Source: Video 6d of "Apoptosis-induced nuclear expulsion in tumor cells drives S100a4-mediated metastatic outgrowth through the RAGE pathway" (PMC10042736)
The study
The authors treat cultured tumour cells with drugs that induce cell death, film their chromatin by time-lapse microscopy, and test what the histone-citrullinating enzyme Padi4, caspases and calcium do to it.

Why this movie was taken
It is one of four matching movies (6a to 6d) of EO771-LMB cells, a highly metastatic mouse mammary tumour line, with or without Padi4 and with or without caspase-3 knockdown. By file order this is the fourth condition: Padi4 knockout plus caspase-3 knockdown. The caption says the cells were serum-starved and treated with navitoclax, a BCL-2 inhibitor used to induce apoptosis; the dose is not given. Green is H2B-GFP, a tagged histone marking chromatin. Single field, one channel. The printed clock runs from 00:00 to 11:48 (h:min) over 60 frames, about 12 min apart. When the drug was added relative to 00:00 is not stated. No scale bar is visible.

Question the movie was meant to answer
What happens to the size, shape and brightness of the H2B-GFP-labelled chromatin over time in these cells, and in how many of them?

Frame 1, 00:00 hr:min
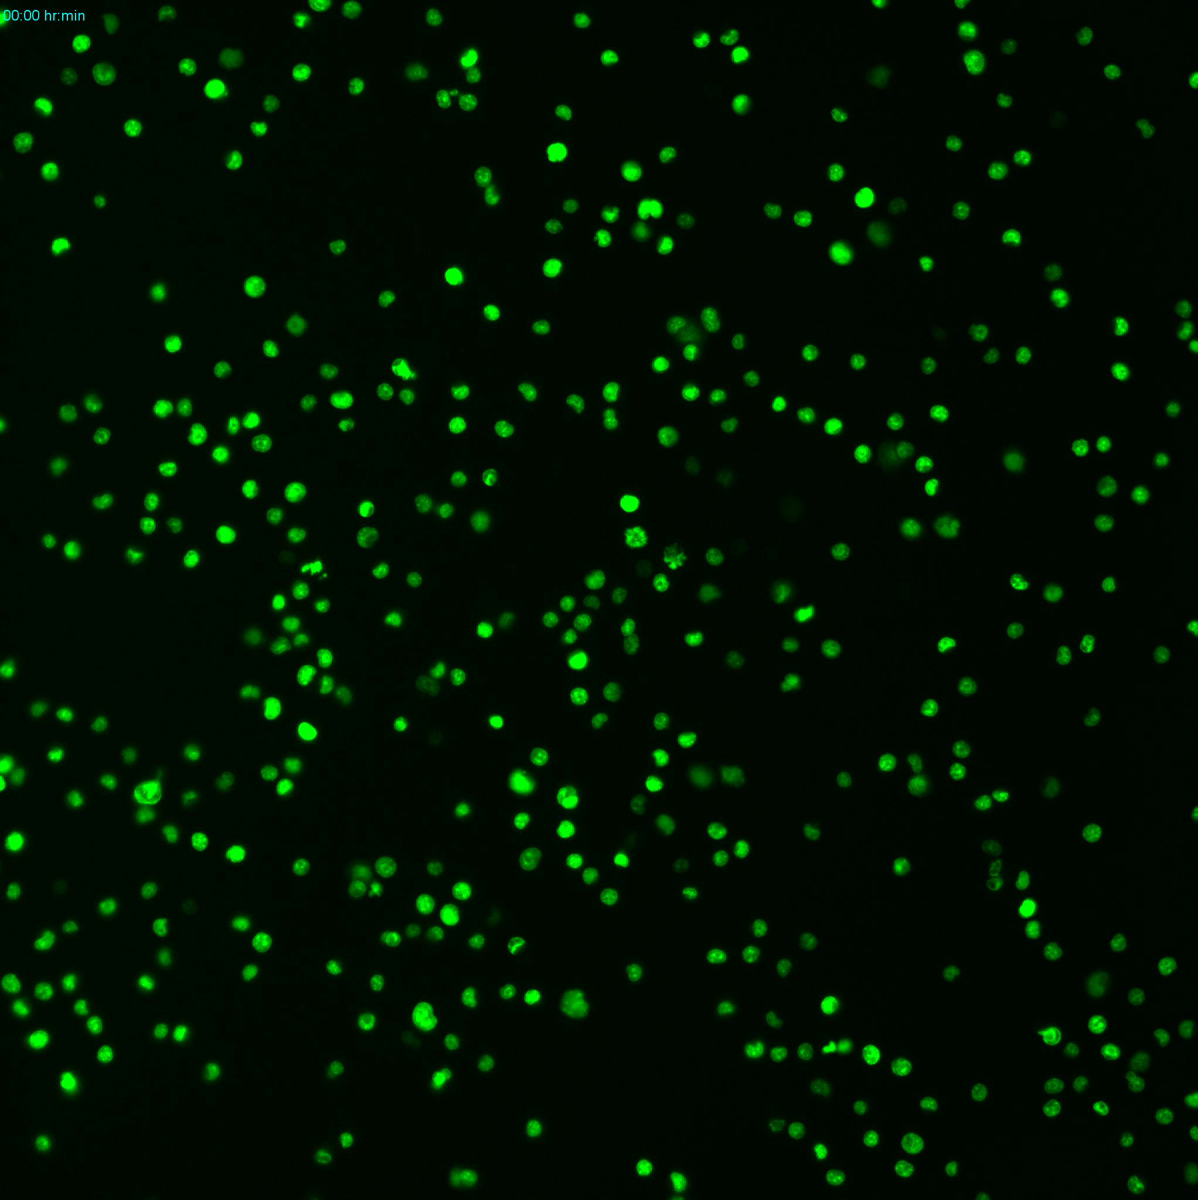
These are mouse mammary tumour cells seen only through their chromatin: H2B-GFP sits in nucleosomes, so it shows how tightly DNA is packed and where it lies, while plasma membranes, caspase activity and calcium stay unseen. From other work, BCL-2 family proteins hold BAX and BAK in check. Navitoclax lifts that restraint, mitochondria release cytochrome c, and caspase-9 activates caspase-3, which unleashes the nuclease CAD and drives nuclear condensation and fragmentation. Padi4, a calcium-dependent enzyme, converts histone arginines to citrulline, which removes positive charge and can loosen chromatin, as in neutrophil extracellular traps. With Padi4 absent and caspase-3 reduced, though probably not eliminated, the movie asks how chromatin behaves when both routes are impaired.

At 00:00 most of the several hundred nuclei keep their chromatin confined, in separate, smooth-edged round or indented bodies, many with mottled internal texture typical of interphase mouse nuclei. A few already differ: one cell's chromatin is broken into irregular pieces, another's is clumped, which could be mitosis or early death, and one large nucleus has a bright rim and a tapering extension. Some nuclei are uniformly bright, through compaction, greater H2B-GFP expression or cell rounding; one frame cannot separate these. Because drug timing is unknown, this is not necessarily an untreated baseline.

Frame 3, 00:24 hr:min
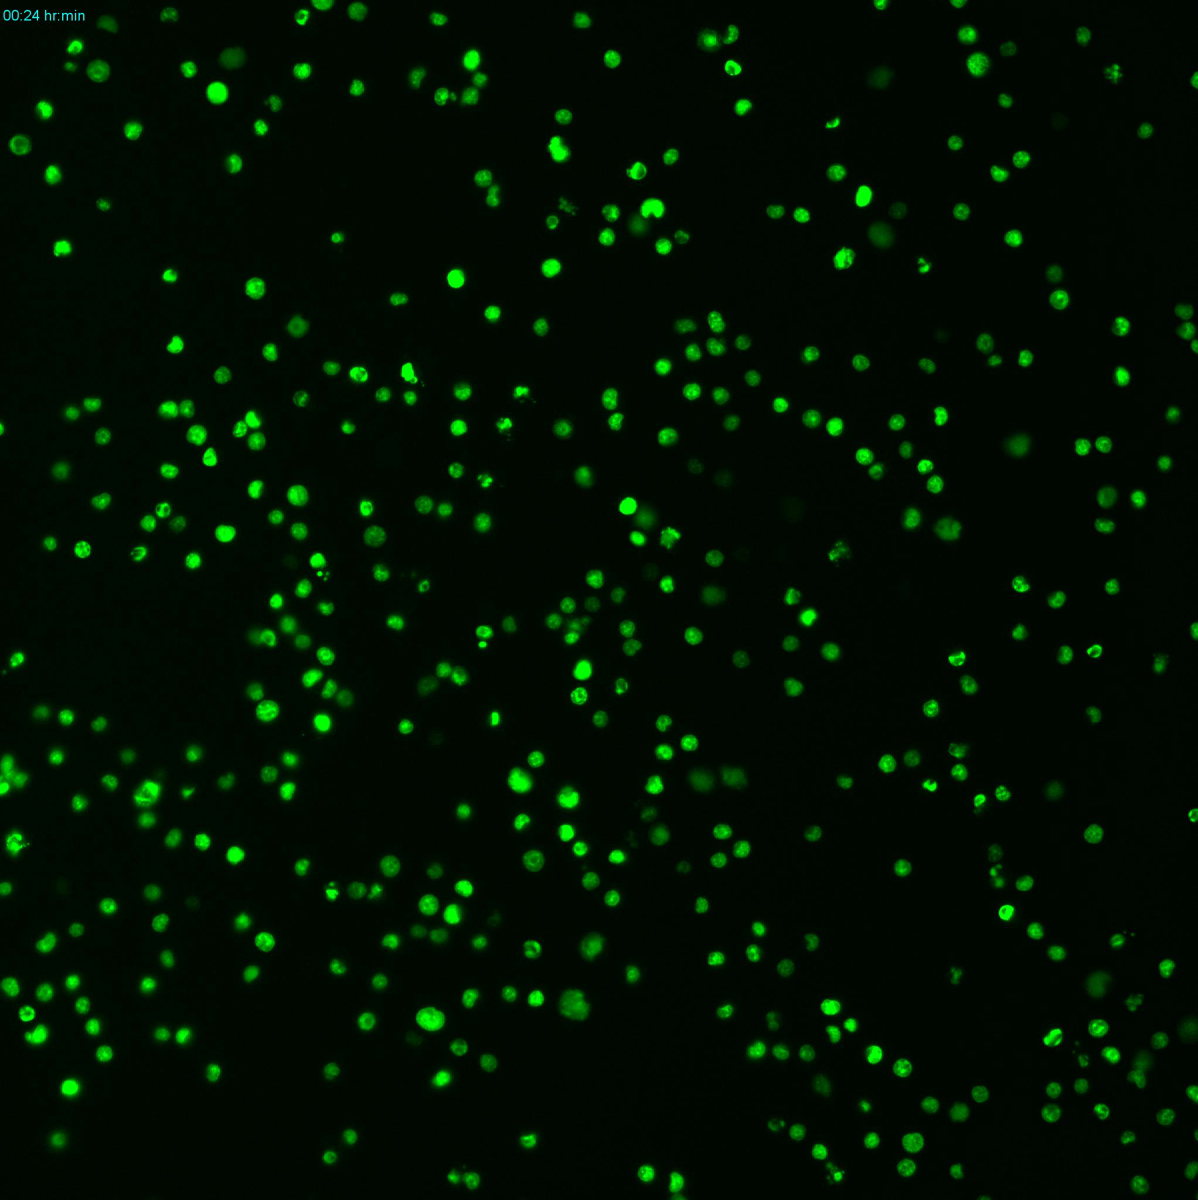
A scattered minority of cells is now dismantling its nuclei, while most keep their chromatin in one intact body. In the central-left group, the cell whose chromatin was already in irregular pieces at 00:00 had separated into small bright granules by 00:12. A nearby nucleus that was smooth at 00:00 had shrunk with granules beside it by 00:12, and was only a small ragged remnant by 00:24. A third stayed whole until 00:12, then appeared as two unequal compact pieces. Others shrank or gathered chromatin into bright clumps and rims. Each change fits within one or two 12-min intervals, while neighbours stay intact, so the cells are acting individually rather than in step.

This resembles apoptotic condensation and fragmentation: the pieces are compact and lie close together, not spread as a diffuse cloud. Such breakup in Padi4-knockout cells suggests that Padi4 is not required for it. Residual caspase-3, or caspase-7 and other nucleases, could probably drive it despite the knockdown. A few bar-like or clumped nuclei could still be mitotic.

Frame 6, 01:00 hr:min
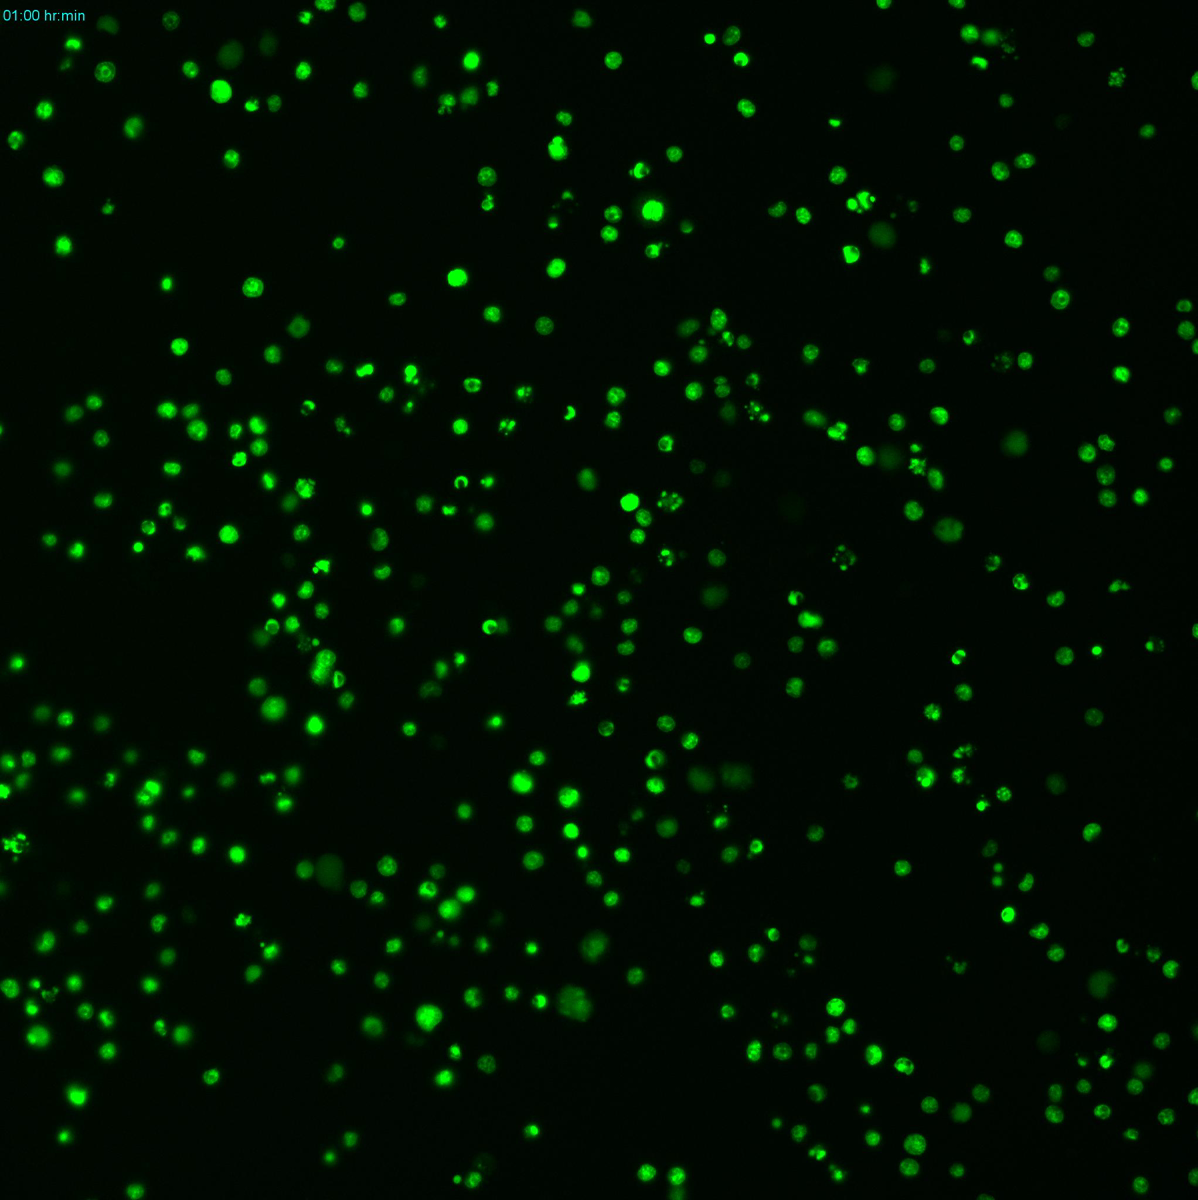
More cells are now entering chromatin breakdown, and individual nuclei reveal an order of steps. In the central-left group, one nucleus that was whole at 00:24 became a hollow ring by 00:48 and an open crescent by 01:00. Other nuclei are further along. Near the centre, one ragged clump had opened into a ring of bright beads around a dim middle by 00:36, and a neighbour that was whole at 00:24 was in beads in the same frame. From other work, rings reflect chromatin condensing against the nuclear envelope, and beads reflect later nuclease-dependent breakup. These cells therefore probably retain some caspase and nuclease activity. The spreading beads are probably carried into membrane blebs, although the membrane is unseen.

In the lower left, one cell goes a step further. Its chromatin lay in tight bright fragments at 00:24, and by 00:36 a smooth, dimmer body occupied the same place. By 01:00 that body was larger, rounder and dimmer again. Its growth in place, while the nuclei on either side stay sharp, makes focus drift an unlikely explanation, so the fragments have probably loosened and mixed within one cell body, without Padi4. Most nuclei remain intact, so entry is still staggered.

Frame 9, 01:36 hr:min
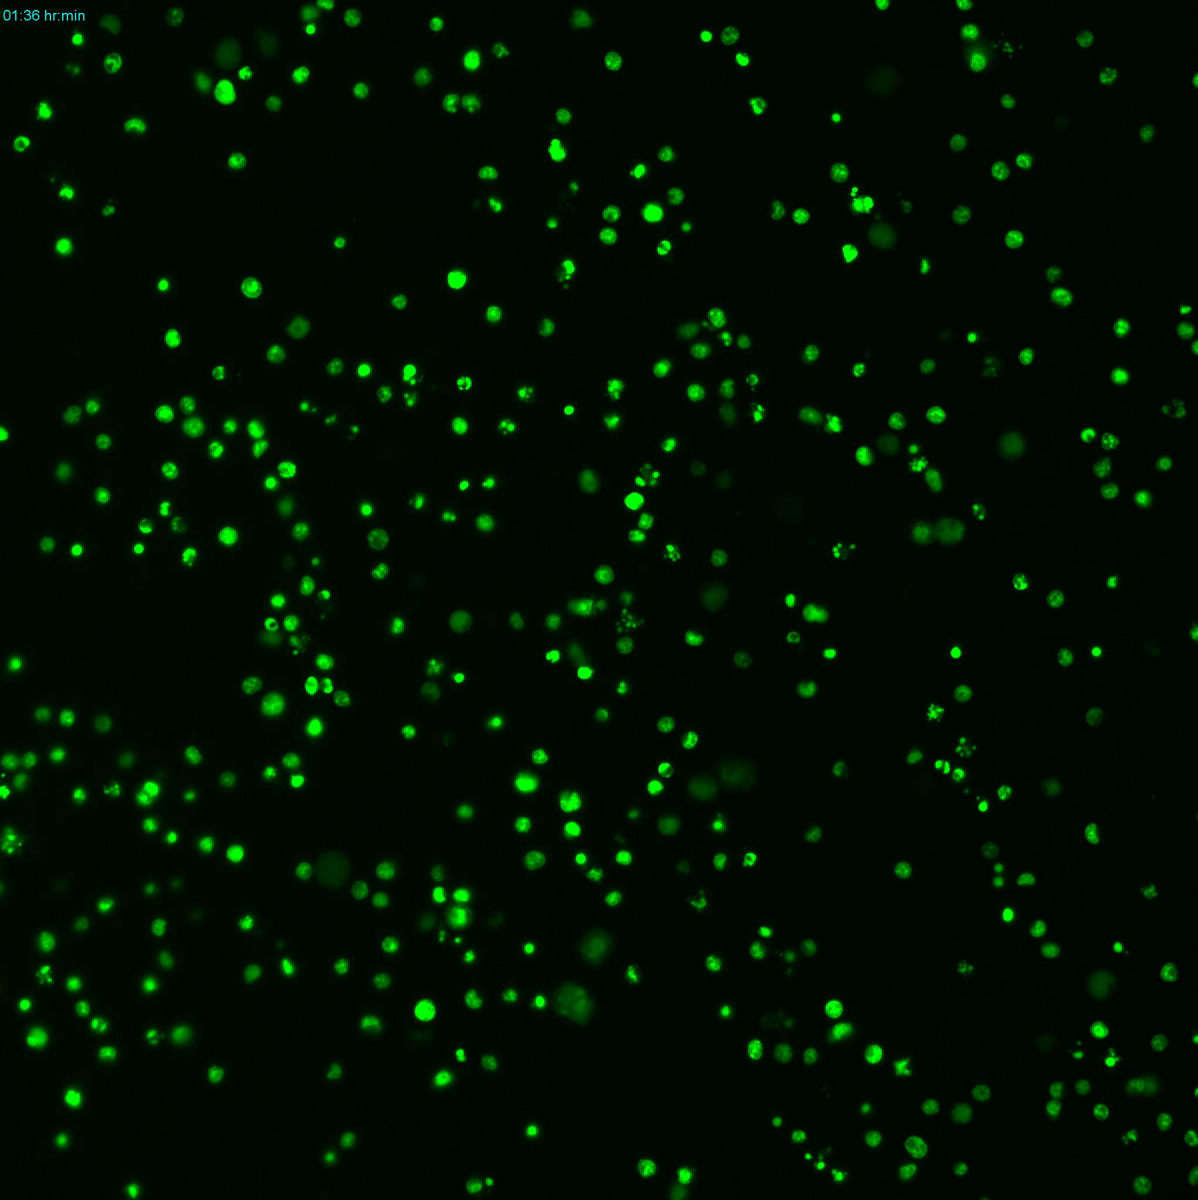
The dying cells now differ in how far their chromatin has gone after the ring or crescent stage. In the upper centre, a crescent at 01:00 had become a small, bright, smooth ball by 01:36, and to the right of centre two adjoining compact pieces had become one by 01:36. In the central-left group, one of two adjacent condensed nuclei was still half-moon-shaped. These cells are condensing without visible scattering into beads. Another nucleus near the centre stayed whole at 01:00, turned granular by 01:24 and became a spread of beads by 01:36. Uneven residual caspase or nuclease activity could explain the divergence.

A further cell, left of centre, the one that looked like two unequal pieces at 00:24, was a crescent at 01:00, and by 01:12 a larger, dim, round body occupied its place, which persisted to 01:36. The dim neighbour that had lain beside the crescent was still separate at 01:12, so it was not the source. This is therefore a swelling like the one in the lower left at 00:36, with chromatin loosening in place, perhaps after loss of nuclear or membrane integrity. It also occurred without Padi4. Most nuclei remain intact, and entry is still staggered.

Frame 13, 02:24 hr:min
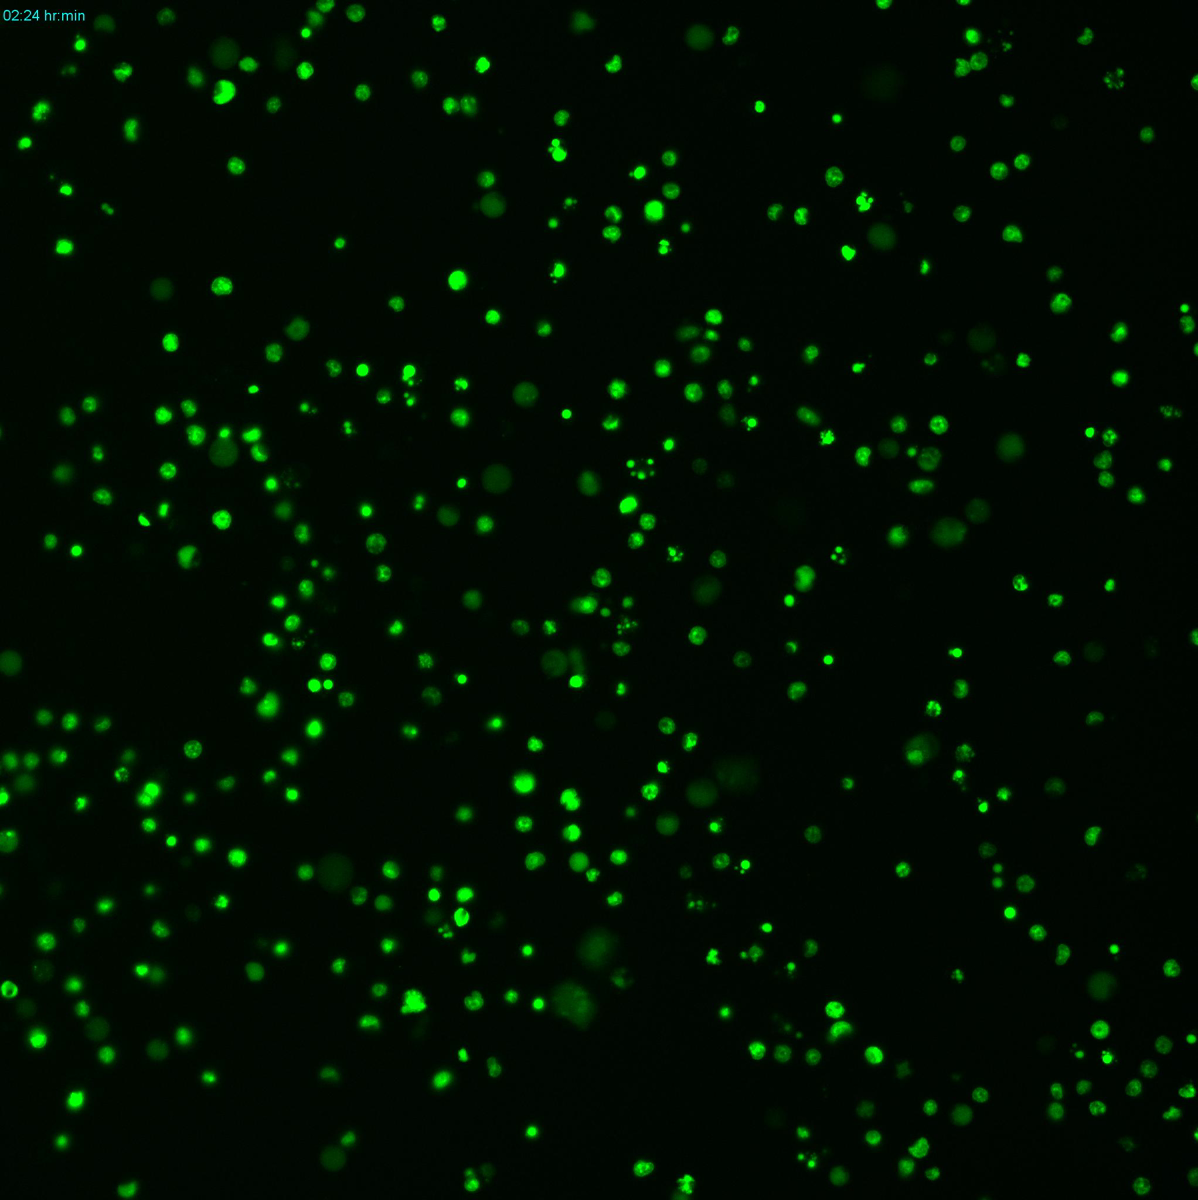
Swelling is now a recurring second step after condensation: compact or fragmented chromatin abruptly becomes a large, dim, nearly uniform round body. In the upper central-left region, a cluster of fragments still present at 01:48 was a smooth disc by 02:00. Nearby, a small bright body swelled by 02:00 and was larger and dimmer by 02:12, and a compact ball in the same group did the same by 02:12. Similar conversions occur elsewhere, each in place, and most resulting discs persist, which argues against drifting neighbours or focus changes.

In such conversions the chromatin covers about four times its compact area at about a third of the brightness, so the total label hardly changes. The labelled histone is therefore first spread through a larger volume rather than lost, through chromatin decondensation or histones leaving DNA. Late membrane failure with calcium and water entry probably triggers it, though neither is visible. If the knockout is complete, Padi4 is not essential for this swelling.

Other cells still form stable balls or beads, including a neighbouring pair that rounded into balls by 02:00, while most nuclei remain intact.

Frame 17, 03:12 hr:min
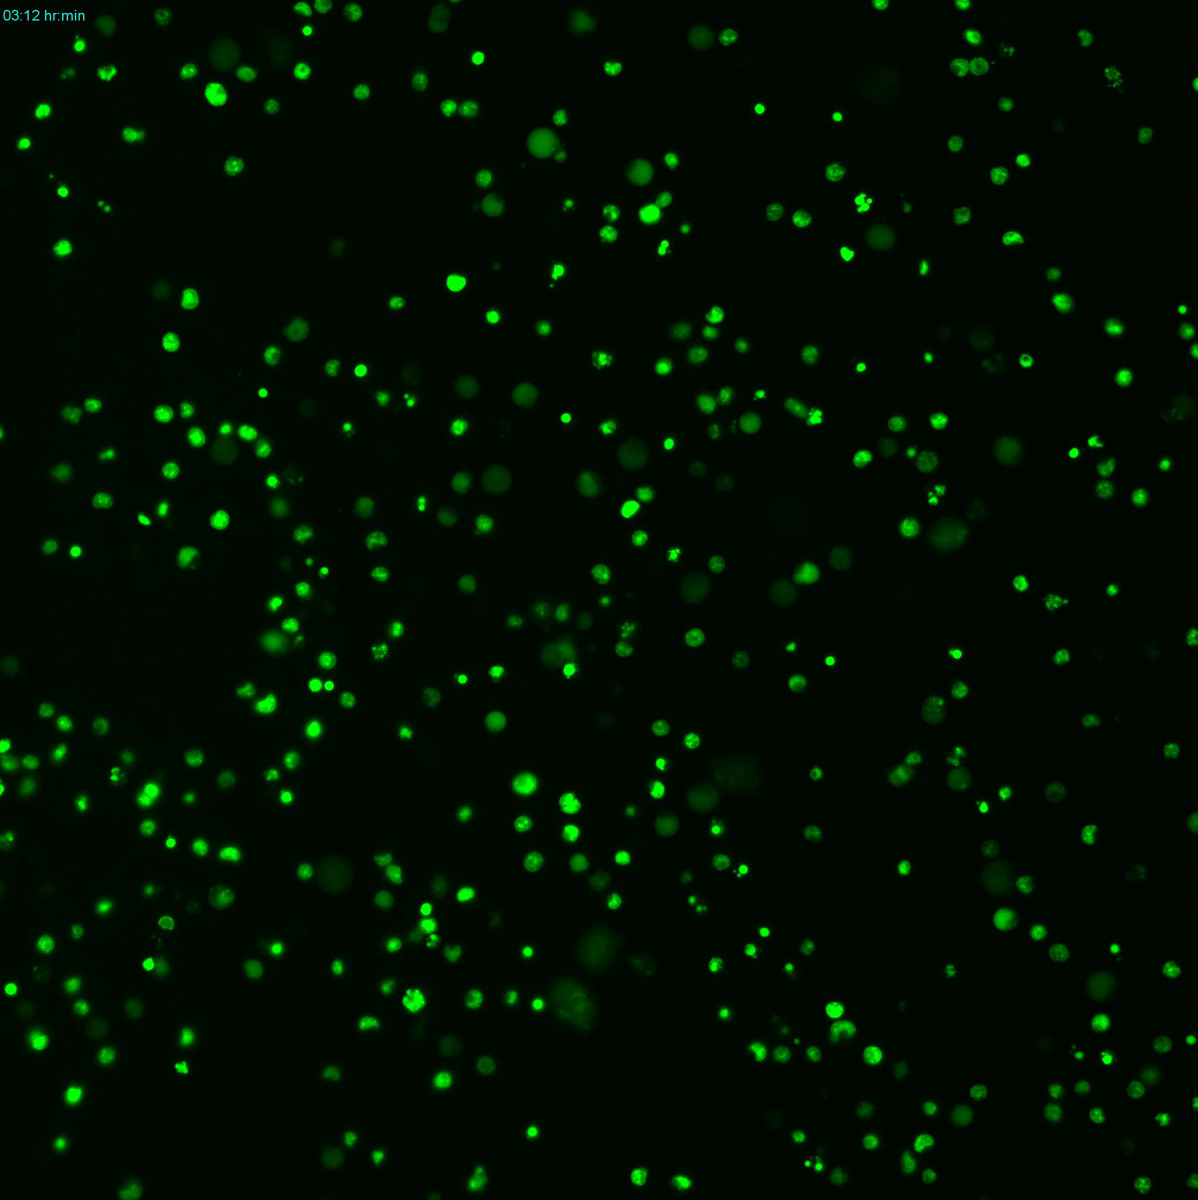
Balls and beads now look less like separate endpoints than stages from which cells can enter the same swelling. Near the centre, one cell's spread of bright beads, still separate at 02:36, became a single large dim disc by 02:48. In the same region, several compact balls expanded into discs between 02:24 and 02:48. The beads probably shared one cell body, whose chromatin then loosened and mixed. Rings can also wait: in the central-left group, a nucleus that had been a ring since before 01:00 was still a notched or crescent body from 02:24 to 03:00, and a larger, blurred body lay there at 03:12, probably its swollen chromatin, although a dim neighbour overlaps it.

The discs differ afterward. Some persist, but one formed by 02:36 was nearly gone by 03:12, so its histone probably escaped through a ruptured membrane, though drifting out of focus could contribute. Another, formed at 03:00, spread to about 1.4 times its area within 12 min and dimmed by about a third while keeping most of its total signal, so dimming can also mean further spreading. The adjacent pair of balls remains compact, so swelling is delayed or absent there, while most nuclei remain intact.

